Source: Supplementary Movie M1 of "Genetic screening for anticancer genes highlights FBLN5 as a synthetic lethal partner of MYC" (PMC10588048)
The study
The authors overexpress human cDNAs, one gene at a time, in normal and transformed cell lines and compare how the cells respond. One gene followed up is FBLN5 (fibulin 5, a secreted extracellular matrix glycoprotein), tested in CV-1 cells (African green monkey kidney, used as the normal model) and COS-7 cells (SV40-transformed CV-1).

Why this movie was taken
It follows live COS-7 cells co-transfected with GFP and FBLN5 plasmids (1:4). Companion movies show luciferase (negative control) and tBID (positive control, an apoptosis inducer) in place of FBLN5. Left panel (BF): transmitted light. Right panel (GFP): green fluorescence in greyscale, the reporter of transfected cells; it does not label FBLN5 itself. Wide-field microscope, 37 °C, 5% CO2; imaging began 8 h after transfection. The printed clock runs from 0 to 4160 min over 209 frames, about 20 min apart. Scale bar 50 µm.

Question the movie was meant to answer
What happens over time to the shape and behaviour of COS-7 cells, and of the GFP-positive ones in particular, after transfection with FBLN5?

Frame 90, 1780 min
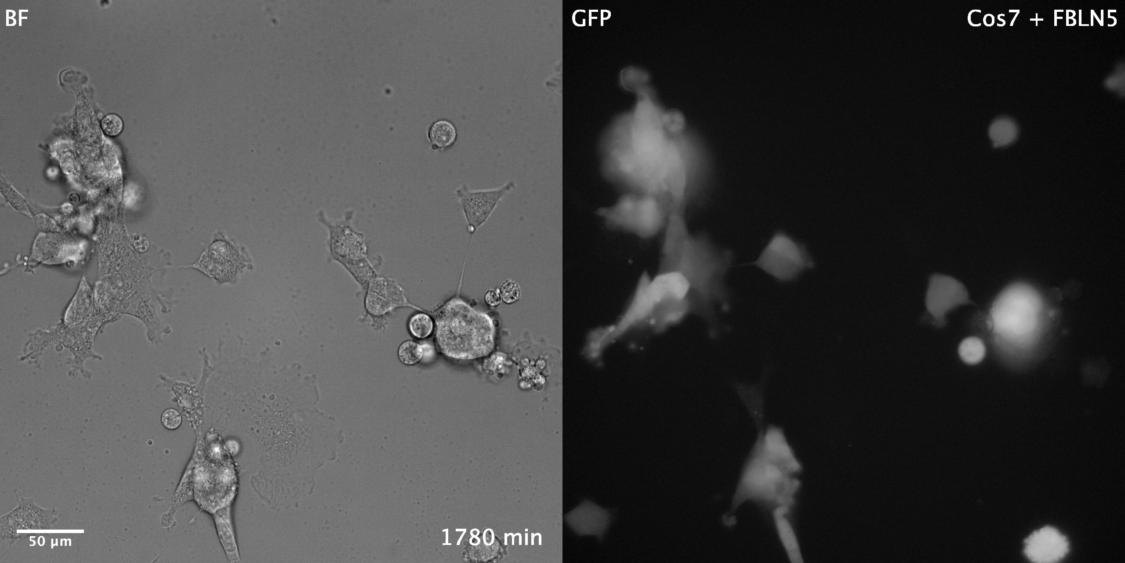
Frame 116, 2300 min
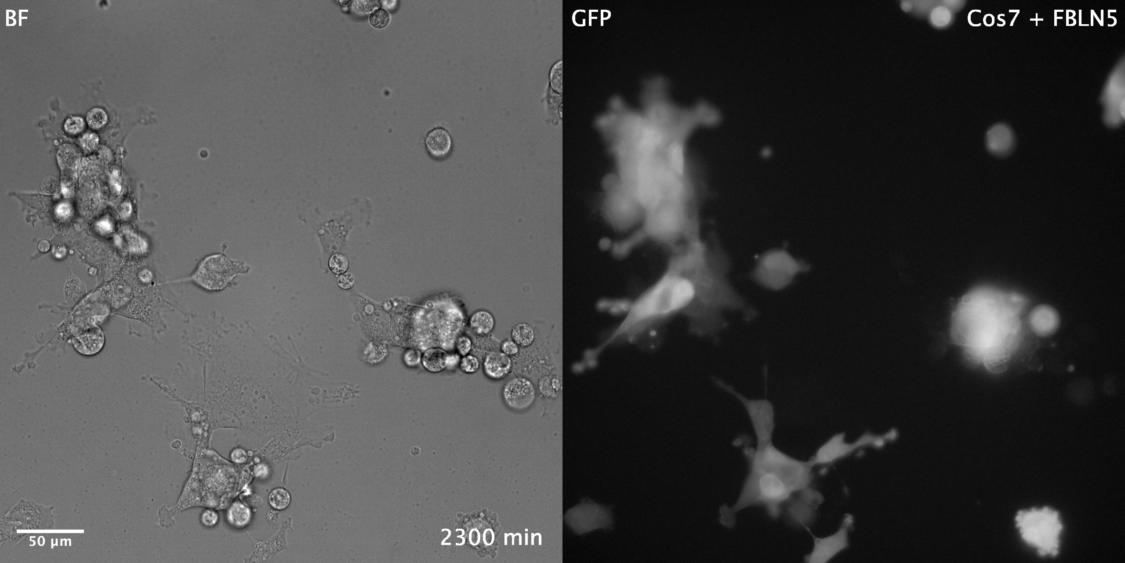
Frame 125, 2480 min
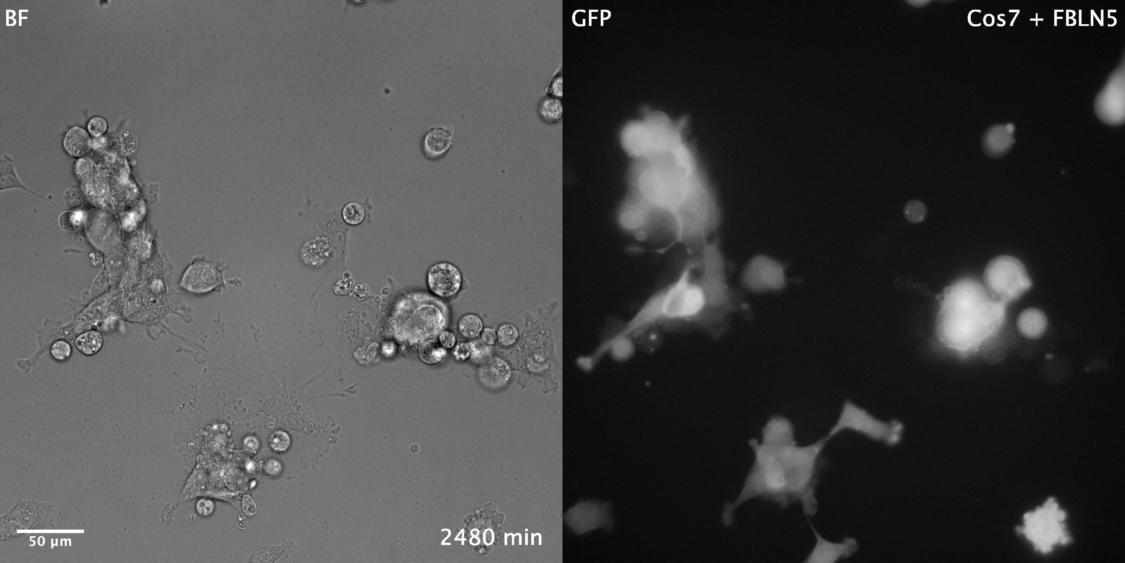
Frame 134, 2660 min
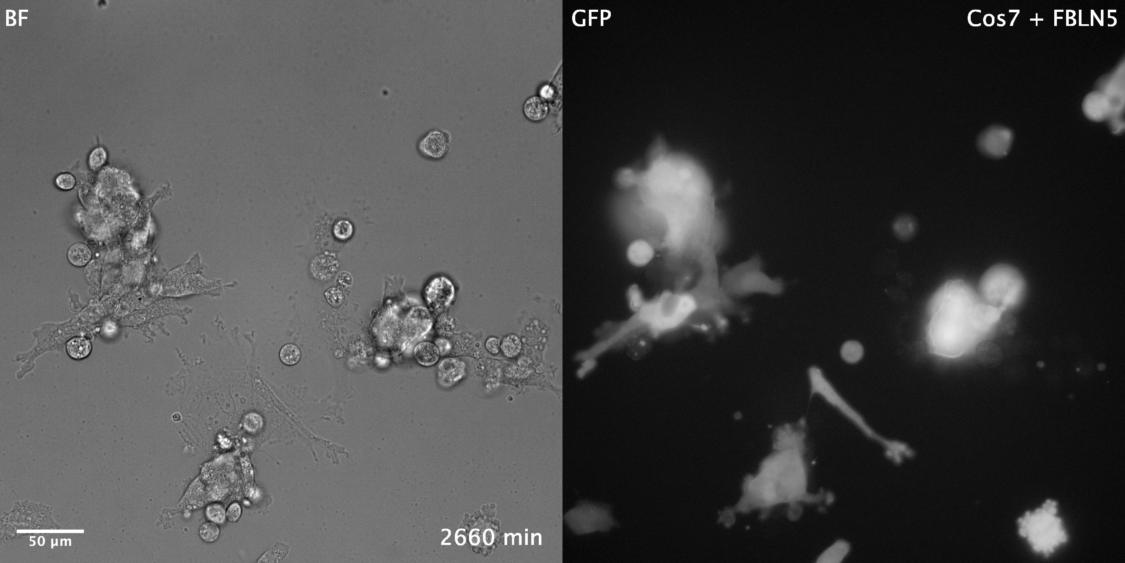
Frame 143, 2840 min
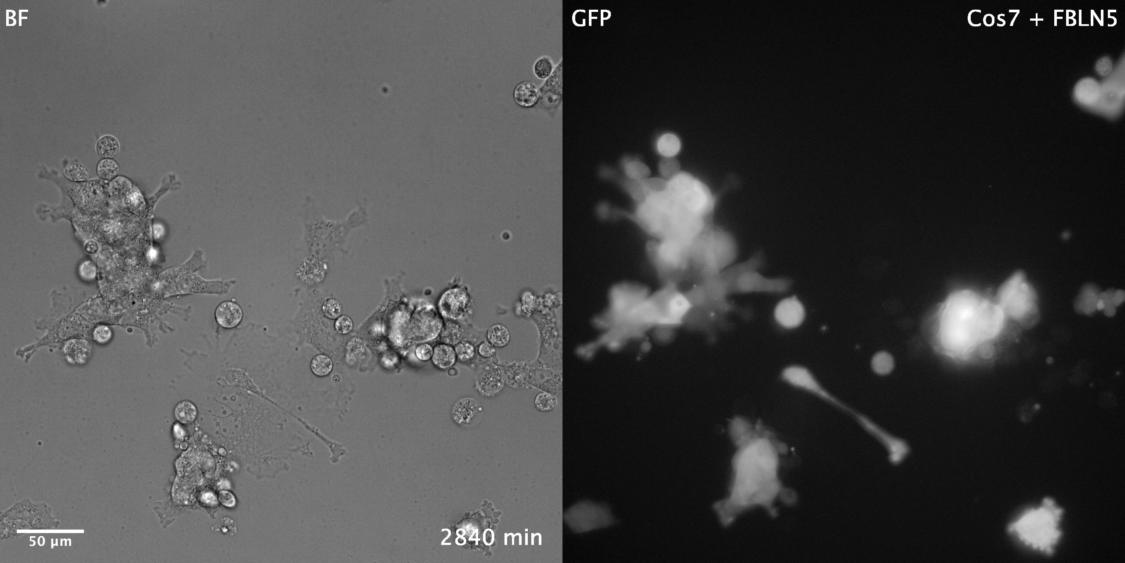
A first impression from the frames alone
Round GFP-excluding hollows persist inside a bright cell: possible cell-in-cell, giant vacuole or dark nucleus. Seen: the bright cell carries one or two dark ovals with bright rims through about 1660-2660 min, and again a dark disc near 3420-3740 min. A dim neighbour has a centre brighter than its cytoplasm, so GFP does not seem to be generally kept out of nuclei. In wide-field a real dark hole needs cytoplasm to be displaced. Established: loss of matrix adhesion can trigger entosis, in which one live cell invades another. Inference: a GFP-negative rounded cell may sit inside or deeply indent this cell, or it may hold a large vacuole. This cell stays attached and motile throughout. The notes do not discuss it.

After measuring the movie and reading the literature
Dark hollows are probably overlaps, not swallowed cells
Dark ovals that seem to sit inside one glowing cell are real dips in brightness, but that 'cell' was built from at least two touching cells, similar ovals appear in both control movies, and nothing shows one cell entering another; what fills the ovals cannot be proved without a membrane or nuclear stain.

The deciding test cannot be run: the movie has no membrane dye, nuclear stain or z information, so enclosure of one cell by another can be neither shown nor excluded. What follows concerns one complex of cells.

The dips are real. Enclosed dim basins occur in 12 of 12 frames f97-108, a middle oval is tracked for 34 frames and a later disc for 22. They are partial, for example 102 between shoulders of 141 and 175, on a log10 display.

The picture of one bright cell with a lasting hollow does not hold well. In f58-78 two GFP-positive bodies of unequal brightness converge. The hollow of f84-96 is an open notch holding a dimmer lobe; it closes at f97 and is gone by about f109. In f112-145 the right side stays brighter than the left in 34 of 34 frames, and the brighter lobe carries a nucleolus-like dot beside the oval. An ordinary gap to the neighbouring cluster gives an even deeper 'hole' with the same detector. I therefore favour overlap of touching cells.

Several results went against a tidy version of this. The oval is only near the visible boundary, on its right at f97-100 and its left at f104-120, and no boundary is resolved at it through most of f122-141. At f97-100 it lies on a granular body. The late disc is flat, round and smooth, which suits a nucleus, but smoothness (22 of 22 frames) fits a vacuole too, and the track linking it to the nucleus seen at f150-154 broke at f169-170. Calling it a nucleus is inference.

Both control movies (2 of 2) contain similar dim ovals. In tBID f200-208 a notch also closes into an oval within what looks like one cell, beside a nucleus with nucleoli. So FBLN5 is not required, and a GFP-poor zone beside a nucleus in a single cell is a fair rival.

Fig. 3 and the supplement do not show or discuss hollows; the text uses the movies only to confirm death-related shape changes. The nearest paper I opened describes entosis in adherent cells, with a round inner cell and crescent outer nucleus. Neither is visible here, and nothing remains as new.

Odds: overlap or own nucleus about 65%, vacuole 14%, organelle zone 12%, cell-in-cell 5%, others 4%. A nuclear stain, a membrane dye and a confocal stack would settle it.

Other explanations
1. Large vacuole, about 14%, mainly the late disc. For: sharp outline about 14 um across, smooth interior. Against: no refractile vacuole edge; smooth texture does not separate it from a nucleus.
2. Organelle-rich zone beside the nucleus that displaces GFP within one cell, about 12%. For: granular body under the oval at f97-100; the tBID hole at f204-208 lies beside a nucleus over vesicle-rich cytoplasm. Against: two bodies are seen converging in the main movie.
3. Cell-in-cell (entosis) or deep lasting invagination, about 5%. For: rounded cells touch this complex; the early notch holds a GFP-dim lobe partly wrapped by brighter ones. Against: in the frames viewed no round inner cell enters and no crescent nucleus is seen; the early oval reverses by about f109.
4. Rounded cell above or below that shades it, about 3%. Against: GFP-positive round cells add light, and the neighbours lie beside the dark disc.
5. Compression, focus or display artefact alone, about 1%. Against: dips persist and move with the cells over tens of frames.

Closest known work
Nearest opened: PMC5624876, entosis in adherent A431 and MCF7 at a constant 1.5-2%, with a rounded inner cell in a large vacuole and a crescent outer nucleus. Same: adherent culture, time-lapse. Differs: neither sign is seen here. Nothing is left as new: a GFP-dim oval alone does not show enclosure.
PMC5505699 (opened): mitosis-driven, ROCK-dependent entosis in adherent cells, shown by confocal with cell and DNA stains. Differs: no such markers here.
PMC7650553 and PMC4807364 (abstracts only): SV40 infection vacuolates monkey cells through capsid VP1. Differs: COS-7 were transformed with origin-defective SV40 DNA, not infected.
PMC6053083 (abstract only): GFP diffusion in nucleus and nucleolus, background.
Searches for COS-7 entosis and fibulin-5 with cell-in-cell gave no direct match.

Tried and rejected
One continuous hollow: rejected, three episodes. Late disc as a continuously tracked nucleus: track broke at f169-170. Oval exactly on the cell boundary: only approximate, and unresolved in most of f122-141. Texture as a nucleus test: not discriminating, with a biased ring. The clean tBID hole as a GFP-dim nucleus: rejected, the nucleus lies beside it. Automatic hole counts (31 main, 40 luciferase, 102 tBID) are not rates: repeated holes, different densities and lengths. Survey of nuclear GFP in single cells was mis-centred and uninformative. A fixed-threshold contour missed shallow dips and was redone.

